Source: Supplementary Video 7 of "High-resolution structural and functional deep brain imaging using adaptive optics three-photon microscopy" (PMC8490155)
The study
The authors build a three-photon microscope (1,300 nm excitation) with adaptive optics and heartbeat-gated scanning, and use it to image neurons and astrocytes deep in the brain of living mice through a cranial window.

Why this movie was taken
It belongs to the astrocyte recordings; the text cites it for protoplasmic (gray-matter) astrocytes in cortical layers V-VI of lightly anaesthetised mice. Astrocytes express the calcium sensor GCaMP6f from a virus (brighter when calcium rises). Left: fluorescence in pseudocolour, dark blue low to green/yellow-white high, with a clock in seconds. Right: a black panel labelled "#Domains", most likely the active calcium microdomains found by the authors' detection software, with their number. The clock runs from 0.0 to 217.8 s over 100 frames, about 2.2 s per frame. No scale bar is visible. Unsure: whether this is the cell field of the related figure (835 µm deep, visual cortex), and whether full aberration correction was on.

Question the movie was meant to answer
What does the calcium signal in these deep astrocytes do over time, and where in the field?

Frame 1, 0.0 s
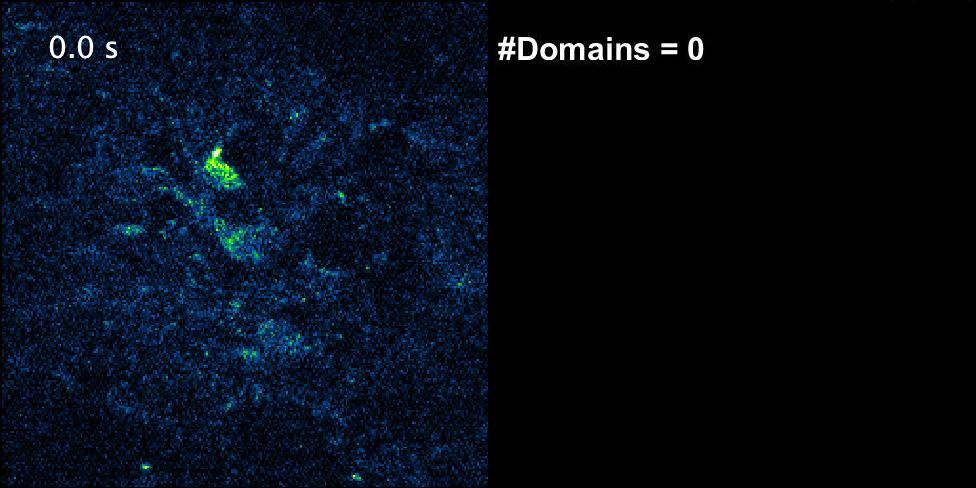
These are protoplasmic astrocytes of the deep cortical gray matter, whose somata send out branches that divide into a sponge of fine leaflets around synapses, with endfeet on blood vessels. Astrocytes signal largely through calcium rather than action potentials. In other work, transmitters and neuromodulators such as noradrenaline act on G-protein-coupled receptors, and IP3 then releases calcium from the endoplasmic reticulum, while channels and mitochondria probably contribute to small local events in processes. Such events can stay confined to microdomains or spread through a cell and its neighbours over seconds. GCaMP6f reports these rises, and the recording asks where and when they arise without an evident stimulus in a lightly anaesthetised mouse.

At the start the network appears to be at rest: the detector finds no active domain. One compact soma is brightest, a second just below it is dimmer with a process leading away, and a probable third is fainter still. Short process segments and puncta lie in a weak haze, probably fine leaflets too thin to resolve. The brightness differences cannot yet be read as activity, because viral expression level, resting calcium and position in the focal plane all affect them; only change over time will separate these.

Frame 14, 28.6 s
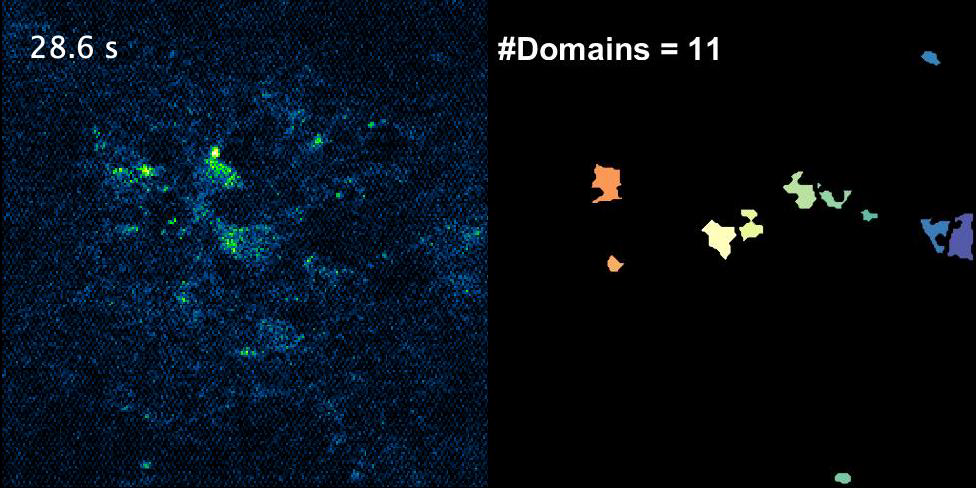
The astrocytes have left rest, and calcium is rising in scattered local patches rather than through whole cells: active domains climb from none at 4.4 s to 3 at 8.8 s and 11 by 26.4 s. The clearest rise is in a process cluster beside the brightest soma, weak at 19.8 s and bright at 24.2 and 28.6 s. Its brightest point moves nearer the soma, perhaps reflecting spread along a branch or neighbouring release sites firing in turn. That soma stays unmarked and dims somewhat, so its brightness probably reflects mostly baseline signal.

The second soma is flagged from 26.4 s as its signal steps up slightly, by roughly a tenth, so a small somatic rise accompanies the events in processes. Domains between it and the far edge do not appear in spatial order, arguing against one travelling wave. Some last about 20 s, which would fit sustained or repeated release from internal stores. A patch above and beyond the brightest soma flares at 8.8–11.0 s and largely fades by 13.2 s without being flagged, so the count misses some activity. Fixed domain outlines cannot show spread.

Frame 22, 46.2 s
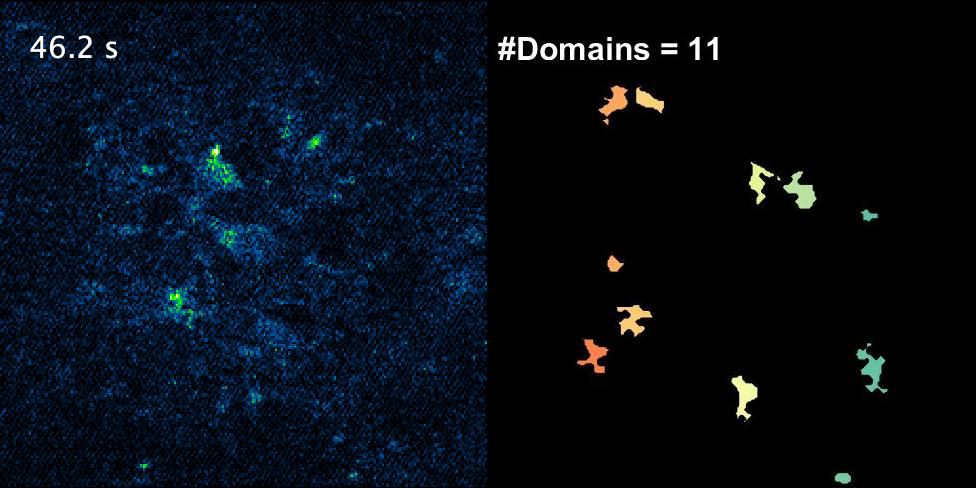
The active set in this network is turning over: calcium falls back at earlier sites while others switch on, so the similar counts at the two ends hide a rise to 16 domains at 37.4 s and a drop to 10 at 44.0 s. The process cluster beside the brightest soma fades and leaves the active set between 39.6 and 44.0 s. Pumps returning calcium to the endoplasmic reticulum and out of the cell probably drive this recovery.

The second soma also dims as its flag ends, which suggests its earlier flag reported a real calcium elevation. The far-edge haze weakens too, with its domains off by 46.2 s.

Meanwhile a process cluster below the second soma, just emerging at 28.6 s, climbs over about 10–15 s and stays bright to 46.2 s. This gradual climb fits continuing or repeated local release, but nearby outlines do not clearly cover it, so the count may miss it. Staggered onsets and endings favour locally controlled microdomains, although the clustered endings near 40–44 s could also reflect a shared input waning.

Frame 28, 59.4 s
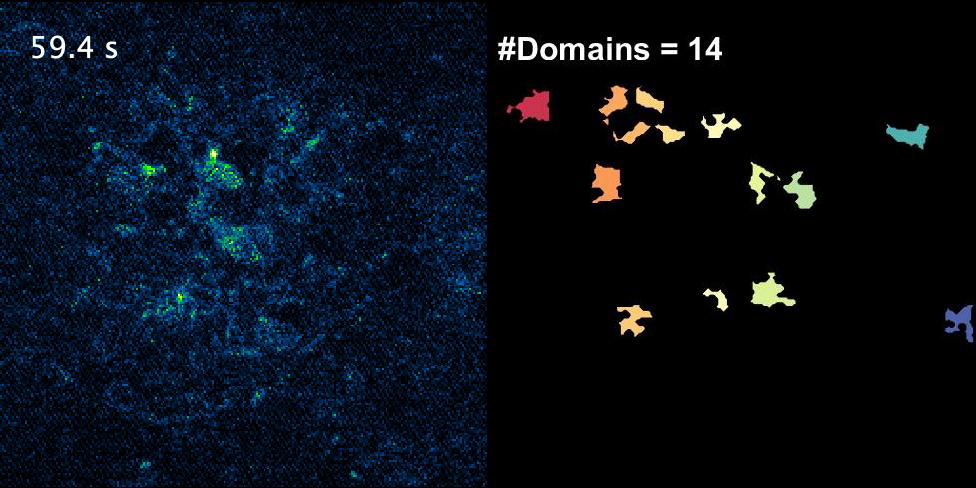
Calcium activity in the network is relocating, shrinking in the lower part of the field while neighbouring processes around the brightest soma are recruited. The count hides this, staying at 10–12 until 57.2 s as five lower and far-edge domains switch off by 55.0 s and new ones join above and beside that soma between 48.4 and 55.0 s. A process patch beside it, possibly the one active earlier, brightens again most clearly by 59.4 s. Stepwise recruitment of nearby domains could reflect calcium release spreading within one arbor or separate branches sharing local input; cell borders are not resolved. The soma itself stays unflagged.

The process cluster below the second soma loses its bright peak, while weaker signal extends along its flank into a flagged domain, so the count captures at least part of this event. By 59.4 s four domains appear near the third soma and at the far edge, raising the count to 14. Their scatter argues against one advancing wave. Two domains drop out for a single frame, probably threshold crossings rather than recoveries.

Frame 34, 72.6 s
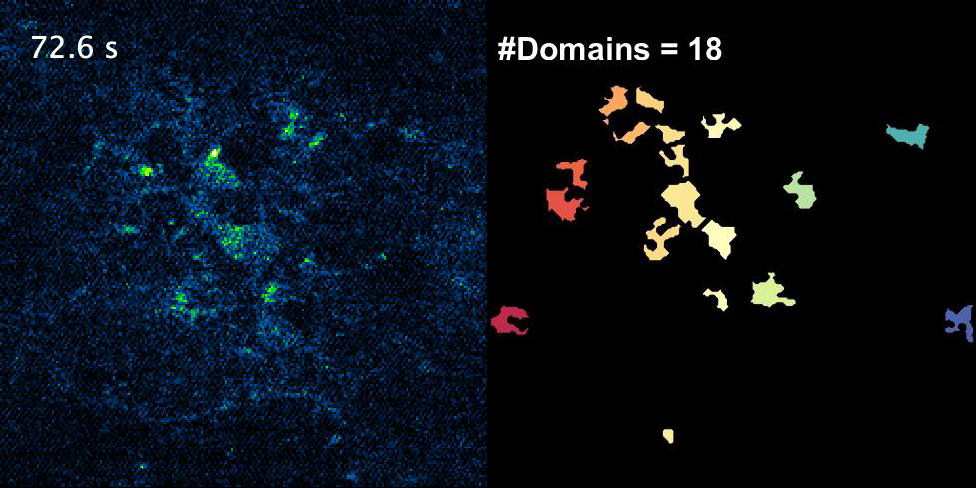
Calcium activity is now gathering around the second soma and its processes, taking the network to 18 active domains, its highest count so far. That soma is flagged from 63.8 s, its second episode, and shows brighter spots along one side from about 68 s. A process beside the brightest soma joins at 66.0 s, and the stretch between the two somata and a branch flanking the second soma join only at 72.6 s. The middle follows both ends, which argues against simple spread from one source; separate sites summing, or a shared input, could also link them. The brightest soma remains unflagged.

A compact process patch near the third soma brightens by 68.2–72.6 s inside a domain flagged since 59.4 s, suggesting sustained, strengthening release. The cluster below the second soma flares again around 64–66 s, then weakens as its flank domain switches off. A process patch above and to the far side of the brightest soma brightens by 72.6 s without a matching outline, so the count still misses some activity.

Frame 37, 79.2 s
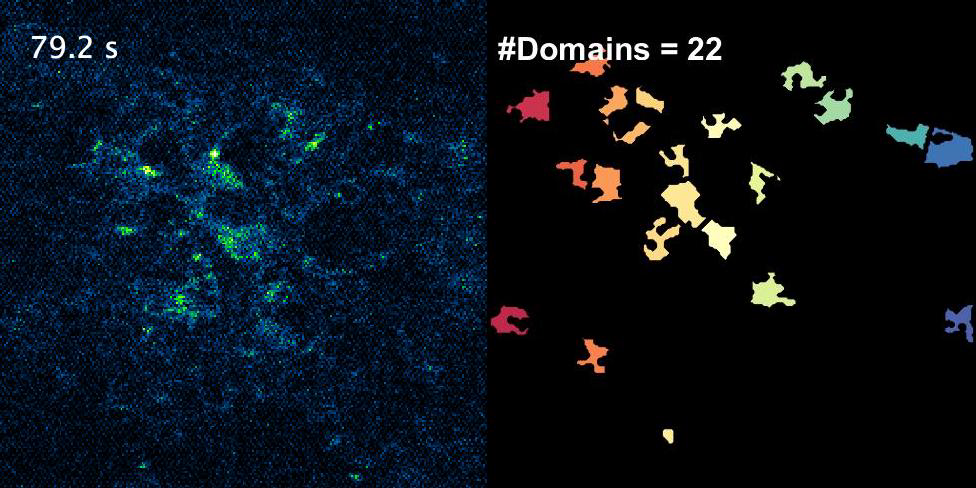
Calcium activity in the network is broadening: outlying processes join while the second soma and its neighbouring branches stay active. Six domains are newly flagged together at 74.8 s, scattered around much of the field, lifting the count from 18 to 23; it peaks at 25 at 77.0 s and falls to 22 as three end. Two of the six had dropped out for only one frame and are probably threshold crossings, which leaves four separated onsets. These could reflect a shared input, perhaps neuromodulatory, but coincident local events are as likely.

Local recruitment occurs too. At the far edge, a domain joins beside an already active one at 77.0 s as the tissue there brightens, which could reflect calcium spreading through adjoining processes. The whole image is slightly brighter in that frame, so part of that brightening is not calcium. The second soma's signal remains broad, suggesting sustained elevation. The patch near the third soma dims while its domain stays flagged, so flagged does not mean still rising. The cluster below the second soma strengthens again without an outline, and the brightest soma remains unflagged.

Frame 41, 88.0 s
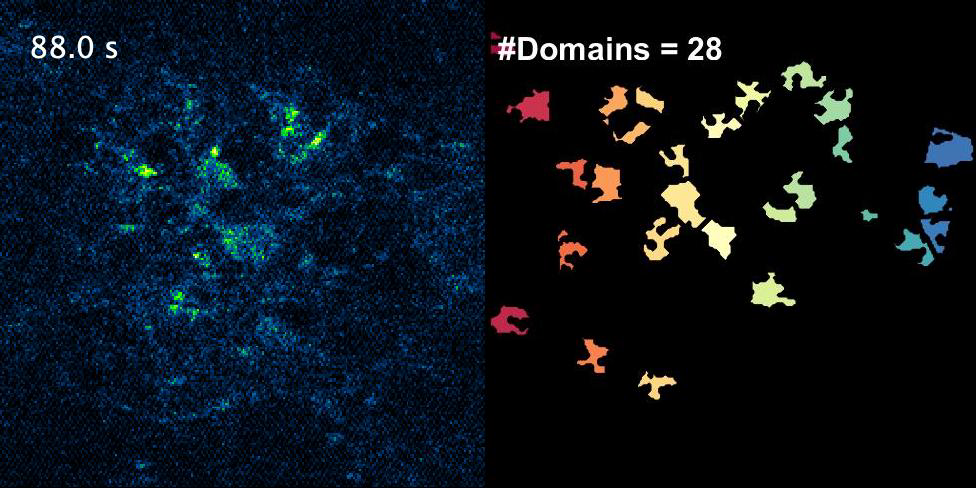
Calcium activity in the network keeps broadening, now mainly through outlying processes on the far side of the two main somata, and reaches 28 active domains, the highest count so far. At the far edge, two domains join below those already active by 81.4 s, two more switch on farther inward by 85.8 s, and one of the earlier upper domains ends by 88.0 s. The haze there also strengthens. This order fits calcium release spreading between adjoining processes, though staggered local inputs could produce it too. The scattered recruitment elsewhere argues against one front crossing the whole network.

The second soma and its branches stay flagged, so their elevation is sustained. Beyond the brightest soma, one flagged process flares briefly at 81.4 s, while two nearby patches brighten by 88.0 s; the outlines surround these patches without clearly covering them. Two domains drop out for one frame each, probably threshold crossings. The brightest soma remains unflagged.

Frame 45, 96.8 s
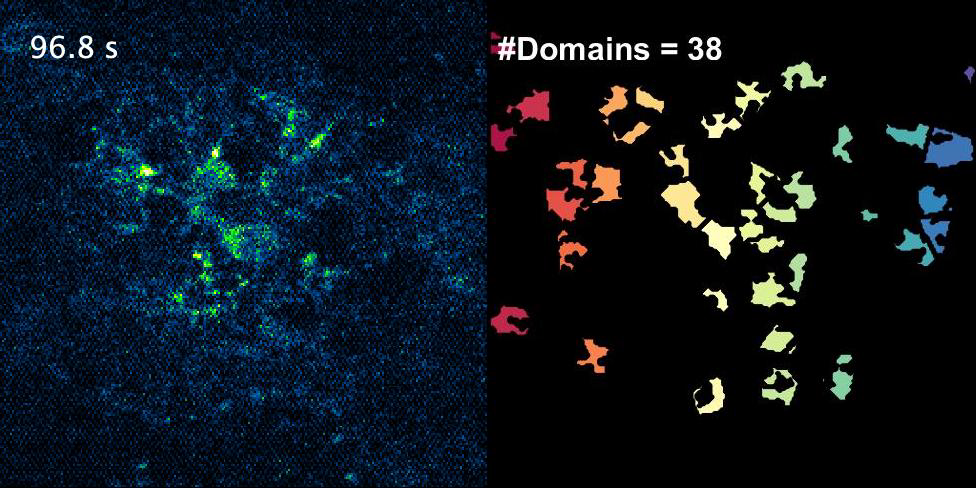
Calcium activity in the network intensifies in steps, to 38 active domains, its highest count so far. Seven domains are flagged together at 90.2 s, from one side of the field to the other, although two of them had dropped out for only one frame. The remaining five could share an input, perhaps neuromodulatory, lowering the threshold for release at several sites, but chance overlap of local events would also explain so few. Two domains then join beside the second soma at 92.4 s, so its elevation probably now involves neighbouring branches. Four more start at 96.8 s, three of them in the lower field.

Fluorescence supports real rises: a process patch below and beyond the second soma brightens from 92.4 s next to a domain flagged at 90.2 s. The cluster below that soma, dim at 90.2 s, rekindles along a short line of spots, mostly without outlines. The flanking branch leaves the active set at 92.4 s, so neighbouring processes remain partly independent. The brightest soma looks brighter at 96.8 s but remains unflagged.

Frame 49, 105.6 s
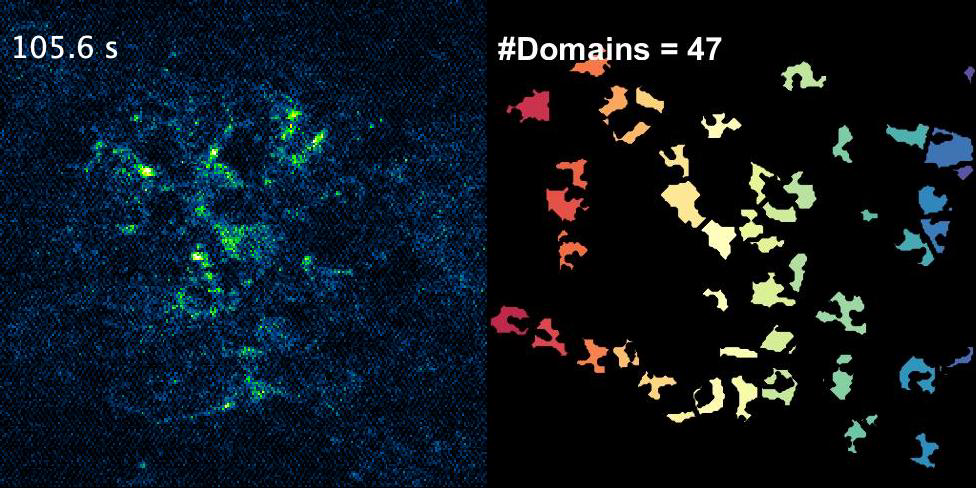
Calcium activity is now moving into the lower field, where a long, thin arc of processes is recruited as the network reaches a new high of 47 domains. Beyond the second soma, a narrow domain joins at 99.0 s, another farther down at 101.2 s, and the gaps along the arc fill mostly at 103.4 s. Its outer and inner parts are flagged before the middle, so one-way spread is unlikely; separate release sites, possibly linked by local calcium or IP3 diffusion, fit better. GCaMP6f supports a real rise, since patches and a fine curved line stand out by 105.6 s. The line could be a slender process or endfeet along a vessel, but no vessel is resolved.

Elsewhere in the lower field, scattered domains also join, so a shared drive may contribute. The count holds at 47 from 103.4 s while several upper domains end, so activity is partly relocating. The second soma stays flagged, and the cluster below it gains a stronger peak still without an outline.

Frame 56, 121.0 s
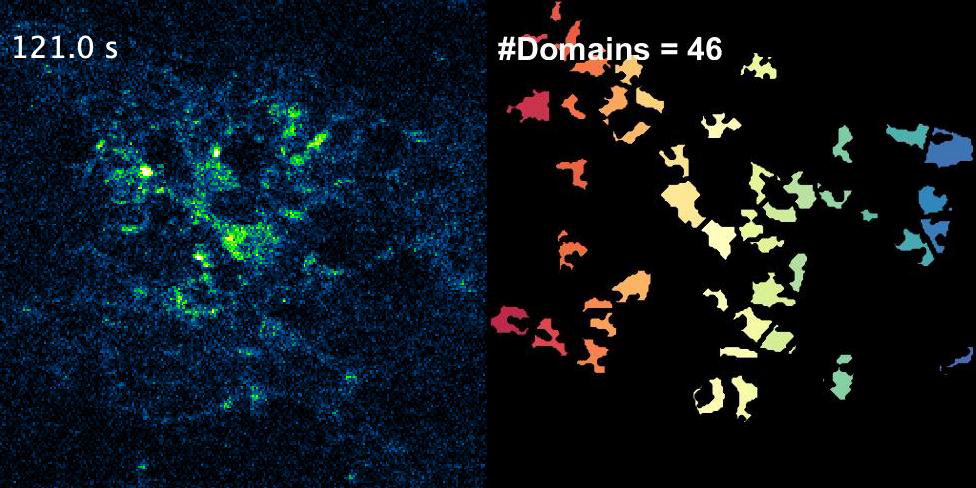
Calcium activity is relocating again, withdrawing from the lower field while processes in the upper field and around the second soma take over. The count therefore peaks at 52 at 114.4 s and ends at 46, almost where it began. The thin arc breaks up from its middle: one segment is off by 114.4 s and others by 116.6 s, while the outer and innermost segments persist. Its middle joined late and recovered early, which supports separate release sites rather than one travelling front.

The third soma fires a brief transient. This compact body, in the same place as at the start, is flagged from 107.8 s, brightens abruptly at 110.0 s, peaks at 112.2 s and is almost back by 116.6 s while still flagged; a process bordering it rises and falls with it, so release probably spans soma and branch. Upper domains join in small groups by 110.0 and 114.4 s, and three more join beside the arc's outer end by 118.8 s, consistent with local recruitment. The second soma and the stretch toward the brightest soma brighten by 118.8–121.0 s, suggesting renewed release on a sustained elevation, although a slight focus shift could contribute.

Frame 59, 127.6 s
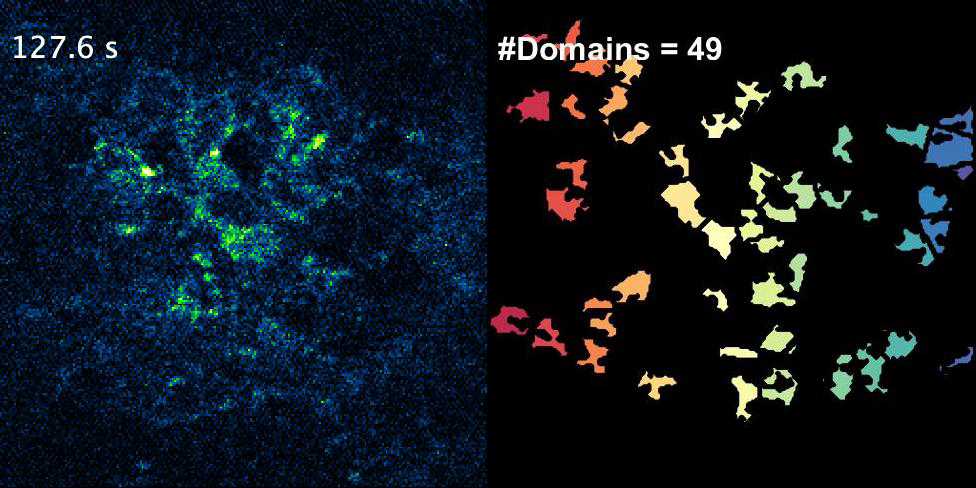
Calcium activity in the network is in near balance, with new microdomains switching on about as fast as others recover, so the plateau of 49 domains from 123.2 s hides turnover. Four begin at 123.2 s and one ends; at 125.4 s, four replace four. In the lower field, a domain joins beside an active one at 123.2 s and another farther toward the far edge at 125.4 s. Fluorescence brightens at both sites by 125.4 s, so these are probably real rises; the stepwise flags could reflect local spread by calcium or IP3, but nearly simultaneous brightening also allows a common input.

A small process spot elsewhere in the lower field brightens by 127.6 s where a domain was flagged at 123.2 s, supporting a real local rise, while remnants of the arc fade. The second soma remains flagged but dims somewhat by 127.6 s, suggesting its renewed release is easing. The bright processes around it surround rounded dark gaps, probably unlabelled cell bodies such as neurons.

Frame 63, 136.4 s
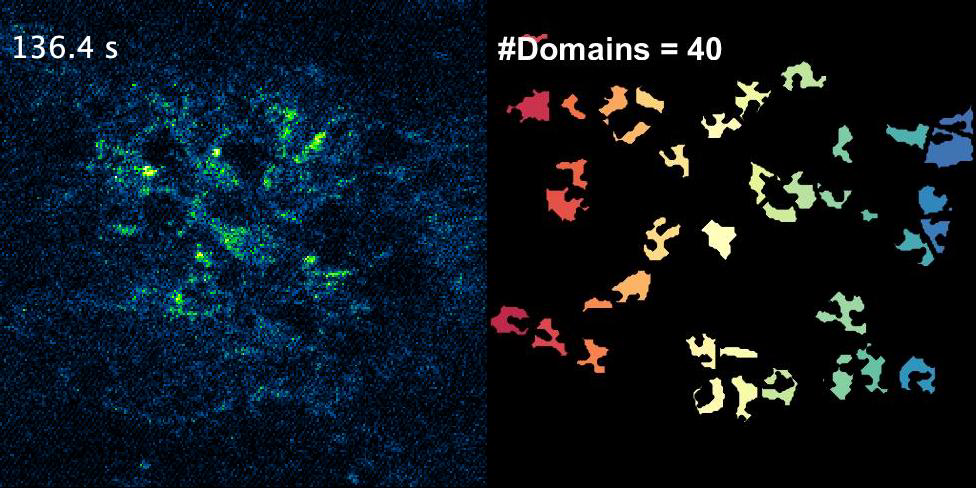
Calcium activity in the network turns from balance to a net loss of active sites. Recruitment still wins at 129.8 s, when adjacent domains in the lower field, others toward the far edge and one beside the stretch between the two main somata lift the count to 51. At 136.4 s nine scattered domains end within one frame, dropping it from 49 to 40. Loss across separate processes could mean a waning shared input letting pumps outpace release, but slow declines crossing threshold together, or a small focus change, would look the same, and one frame cannot show whether the loss will last.

Around the second soma, flanking branches leave at 134.2 and 136.4 s, the second as its fluorescence falls. The stretch between the somata is also unflagged at 136.4 s, but its signal barely changes, so that loss may be only a threshold crossing. The soma dims slightly and stays flagged.

Recovery is not uniform. A process patch below and beyond that soma brightens from 132.0 s although its overlapping domain ended at 129.8 s, so the falling count probably overstates the decline.

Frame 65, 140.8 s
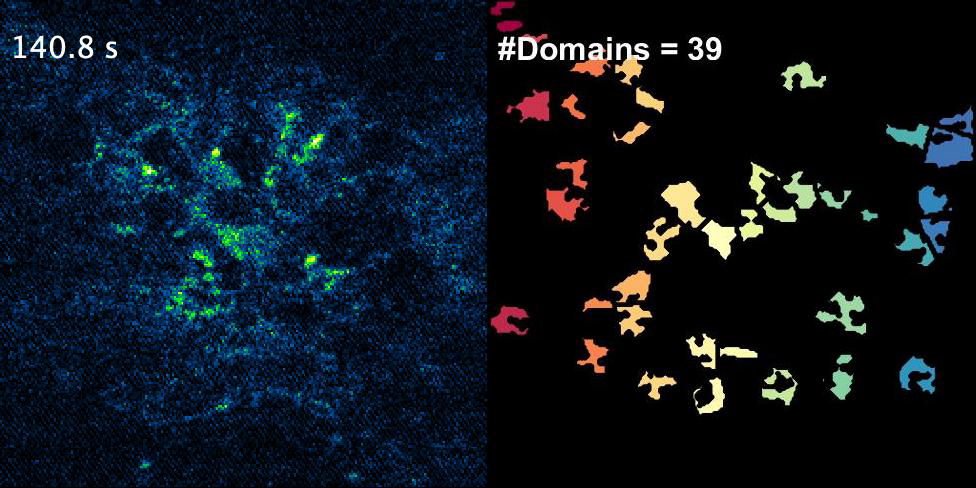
Calcium in the second soma and nearby processes is sustained or renewed while activity around the brightest soma recedes, so recovery is selective. The count rises from 40 to 43 at 138.6 s, then falls to 39. Four of the nine domains lost at 136.4 s return at 138.6 s, among them the stretch between the two main somata and a flanking domain, while GCaMP6f brightens over the second soma. A one-frame absence is more likely a threshold crossing than true recovery, so calcium there probably never fell far.

The cluster below that soma strengthens into a broken ring of bright spots by 140.8 s, still mostly without outlines. This fits renewed release at several sites, perhaps in processes wrapping an unlabelled cell.

Seven domains end at 140.8 s, mainly in processes above and beside the brightest soma, but also in the lower field. Bright patches beyond that soma persist unflagged, so the decline is incomplete. Two far-edge domains merely flicker off and on.

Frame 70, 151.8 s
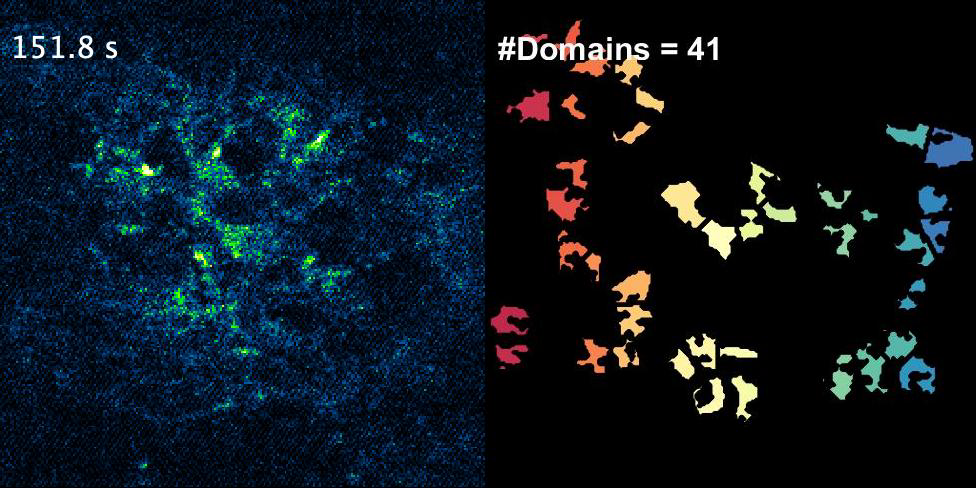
Calcium activity is regrouping, chiefly in the lower field, so the fall in active sites since 136.4 s has paused. The count dips from 39 to 37, climbs to 45 at 149.6 s and falls back to 41. Part of that climb is flicker: several domains lost for one frame simply return. New activity is still clear. Below the second soma, a fresh domain joins at 145.2 s, as a process spot in a nearby long-active domain brightens. Toward the far edge, a domain joins at 147.4 s and brightens in the same frame, together with an active neighbour, which fits linked release sites or a common input rather than one passing calcium to the other. Scattered onsets at 149.6 s suggest that shared or independent inputs also act.

The second soma and the stretch toward the brightest soma stay flagged, and that stretch brightens by 151.8 s as a flanking branch drops out. The ring below breaks into scattered spots, so its release sites are probably recovering unevenly. An unflagged process patch beside the brightest soma flares at 151.8 s, after dimming around 145 s, so activity near that soma has not simply receded.

